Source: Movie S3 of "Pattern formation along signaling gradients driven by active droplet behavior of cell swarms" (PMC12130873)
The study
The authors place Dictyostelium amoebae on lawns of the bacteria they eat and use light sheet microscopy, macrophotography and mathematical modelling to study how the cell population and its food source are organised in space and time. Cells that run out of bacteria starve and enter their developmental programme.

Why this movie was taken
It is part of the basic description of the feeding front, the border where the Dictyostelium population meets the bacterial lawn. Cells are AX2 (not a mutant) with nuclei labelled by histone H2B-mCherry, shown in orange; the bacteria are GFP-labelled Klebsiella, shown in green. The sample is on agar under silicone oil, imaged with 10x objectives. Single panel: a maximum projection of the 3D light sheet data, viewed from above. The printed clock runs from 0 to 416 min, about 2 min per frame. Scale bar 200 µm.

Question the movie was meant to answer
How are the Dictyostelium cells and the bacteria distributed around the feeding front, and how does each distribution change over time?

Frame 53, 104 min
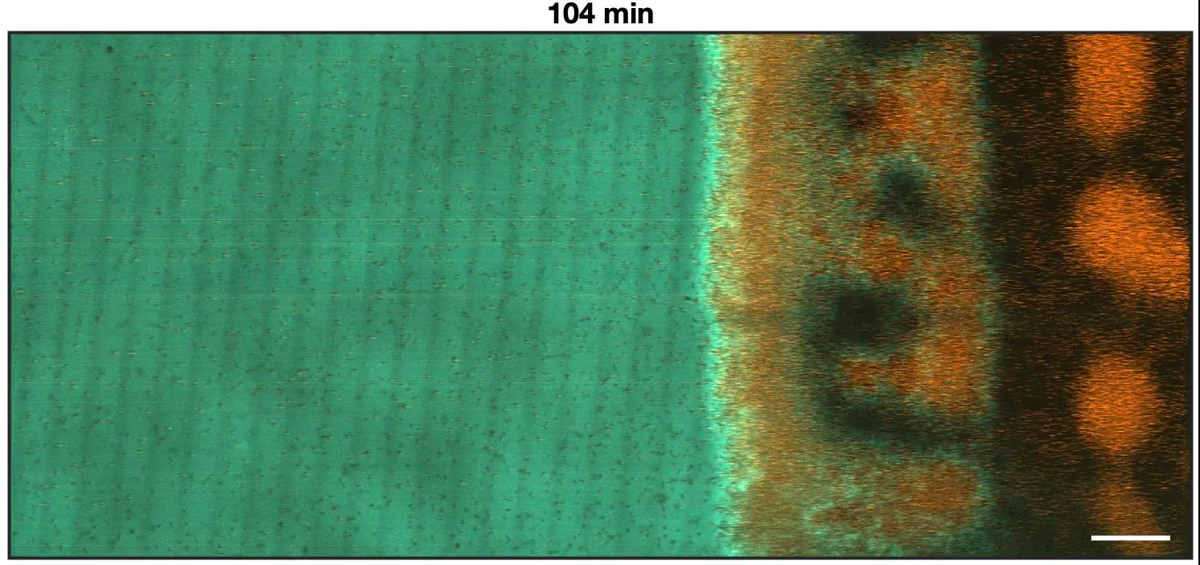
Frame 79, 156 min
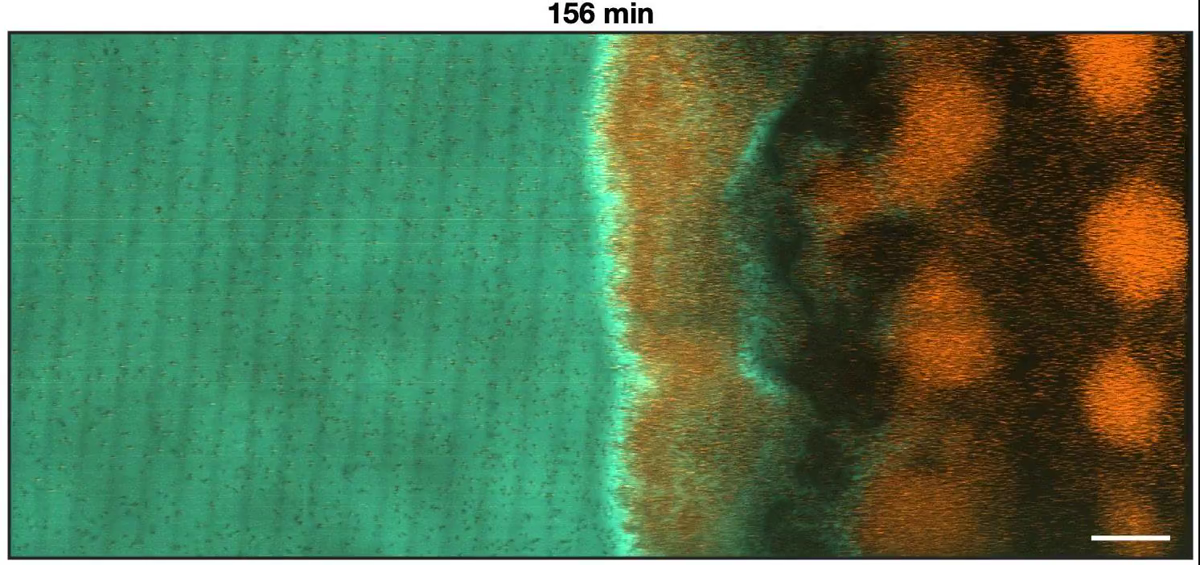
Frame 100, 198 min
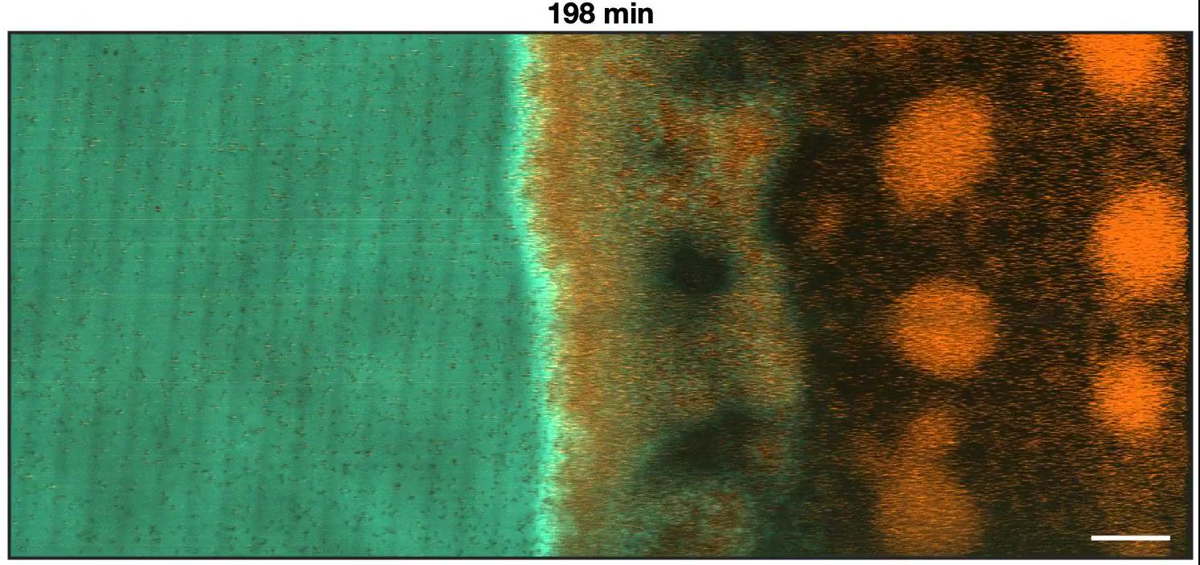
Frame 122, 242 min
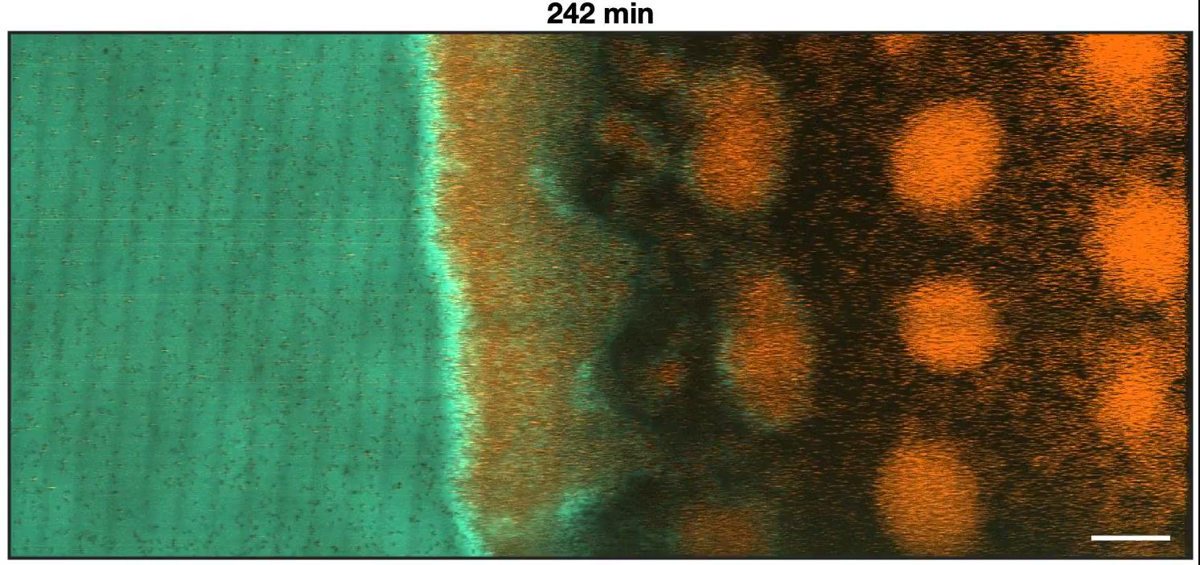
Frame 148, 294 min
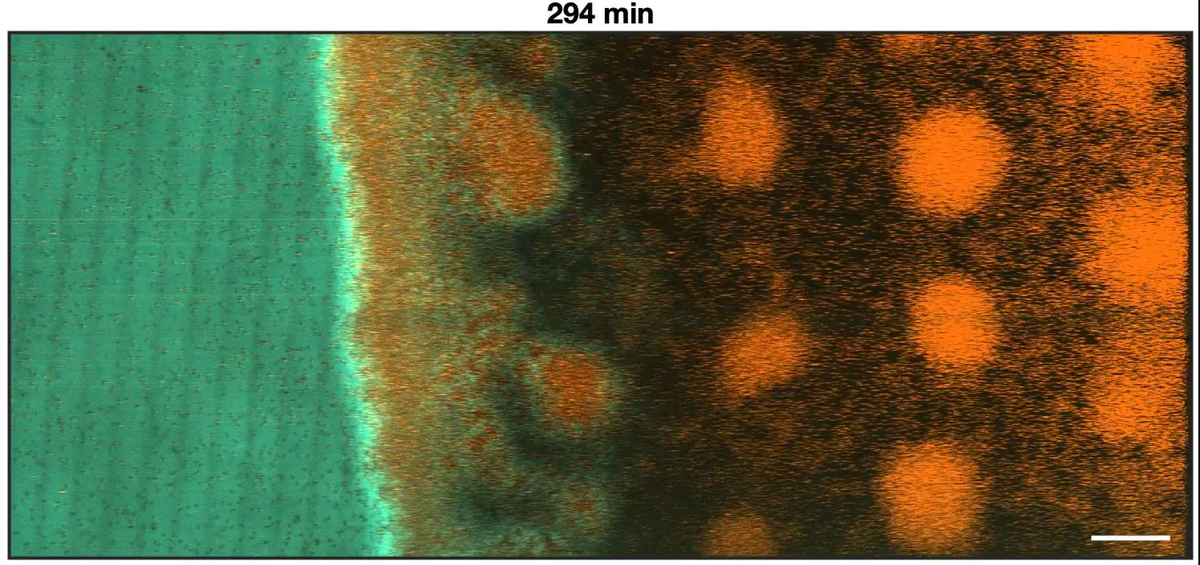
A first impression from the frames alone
Holes often open by amoebae withdrawing from places that still hold bacteria, like rupture of a cohesive film. Seen: in about two thirds of the clearings followed, nuclear signal thins before GFP, typically by 10-15 min. The holes then widen, join, and leave nuclear clumps with GFP edges between them. If local exhaustion of food drove departure, GFP should fall first, as it does in only some holes. Inference: the layer of amoebae may break up mechanically, as a thin liquid film does when holes nucleate, merge and leave droplets, driven by cell-cell cohesion and pull from the front. Attraction to richer neighbouring spots is an alternative. GFP inside phagosomes of departing cells complicates the order.

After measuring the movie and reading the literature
Cells-first timing is not special to swarm holes
Holes do open in the back of this amoeba swarm while some bacterial glow remains, but amoebae thin before bacteria nearly everywhere behind the front, so in this one movie the order of loss does not show that the holes are mechanical tears.

The cause of the holes could not be tested: this movie has no resolvable nuclei, no label for free bacteria and no mutants. What can be tested is whether the order of loss, cells before food, points to tearing. It does not.

As Dictyostelium eats across a lawn, the rear of its band breaks into clumps. The first reader saw holes opening inside the band, nuclei thinning before GFP. The holes are real: they open about 200-400 um behind the front, widen, join and isolate clumps, and they appear in the authors' measured height. There were 31 local openings, 14 of them independent first openings.

Nuclei halve before GFP at 86% of 29 openings, median lead 14 min. But they do so at 85% of 1,578 ordinary sites, and at matched distance the lead is 18 min; only 6 of 29 holes exceed it. Movie S4, a separate dataset, shows the same fading floor trail where the waist thins. The order belongs to the whole band.

Relative to their surroundings holes show mixed order: depending on threshold, nuclei lead in 12-20 of about 30 and GFP in 6-14. The frame-43 hole was GFP-dark (0.16 of its ring) while nuclei were at 1.00 ten minutes before opening; others, such as frame 45, were cells-first.

Is food depletion the trigger instead? The evidence is weak. At opening GFP is below the matched level in 29 of 31, but cells are already leaving then. Among first openings it was lower in 12 of 14 ten minutes before, 11 of 14 twenty minutes before (not significant), and no different at 30-40 minutes. Low GFP within the band did not forecast cell loss 28 min later (correlations -0.35 to +0.03). Unexpectedly, future holes were nuclei-rich 40 min earlier in 9 of 13. This fits neither a simple thin-spot rupture nor simple exhaustion, though a maximum projection is a poor gauge of thickness and dense cells may hide GFP.

The likeliest account remains the paper's: loss of forward gradient and thinning, then break-up of a cohesive droplet, with dewetting and film rupture in its model. I adopt it from the paper; my measurements neither prove nor exclude it. The paper does not discuss enclosed holes, though its maps show them, and its model is pseudo-2D. Spontaneous holes in living sheets are known elsewhere. What is left is modest: counts of in-plane holes in one movie, and a control that removes the original argument.

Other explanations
1. Mechanical rupture independent of food (about 20%). For: widening, merging, rounded clumps; n-first in 12-20 of about 30 locally; GFP does not forecast loss. Against: n-first is generic (85% of ordinary sites); g-first in 6-14; sites were not nuclei-poor beforehand. Untested: tracks, adhesion mutants.
2. Local exhaustion of food as trigger (about 15%). For: clear g-first openings (frames 43, 52, 198); 12/14 low at -10 min; low-bacteria patch in S5 before the frame-43 hole (one hole, approximate registration). Against: correlation negative or zero; about half of the GFP plateau remains at opening; clump interiors are also GFP-dark yet keep cells. Low GFP at opening can itself result from cells leaving with ingested bacteria.
3. Attraction to richer spots (about 10%). For: GFP-bright borders. Against: cells gather where GFP becomes darkest. A negative g-n correlation does not support it either.
4. Projection, shadowing, haze or phagosomal GFP (about 5% for the holes, which also appear in measured height). Much more likely as a contributor to the apparent order and to the negative g-n correlation, because dense cells can hide GFP.

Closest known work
Nearest: PMC12130873 (source; opened). Same movie, droplet and dewetting account, gradient loss before splitting. Left as new: counts of in-plane holes, and the control showing that cells-first is generic.
PMC13469578 (opened in passages): holes open spontaneously in modelled MDCK-like monolayers from active stress; no food gradient; the passages returned do not mention Dictyostelium.
PMC4455131 (abstract only): growing dewetting hole with pearled rim in a passive liquid.
The active-dewetting villus work cited by the source (ref. 42) was searched for and not found in the open collection; a check found nothing relevant.

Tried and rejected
First unmixing run failed on memory, redone. 75 automatic seeds mixed openings with gaps between shed clumps; cut to 31, then to 14 first openings. My first draft called hole sites food-poor on the strength of 29/31 at opening; that is measured as cells are already leaving, and the pre-opening test gave only 11/14 at -20 min (p=0.15), so the claim was narrowed. The low-GFP-forecasts-loss test failed. Matched-distance medians become unreliable once neighbours are holes, so ring contrast was added. S5 was rectified in both orientations; the flipped one was chosen from the clump layout in Fig. S3A, tens of um uncertain, used for one hole only. Radial motion at hole edges was not measured: nuclei are unresolved here, and S8 and S9 lack bacteria.

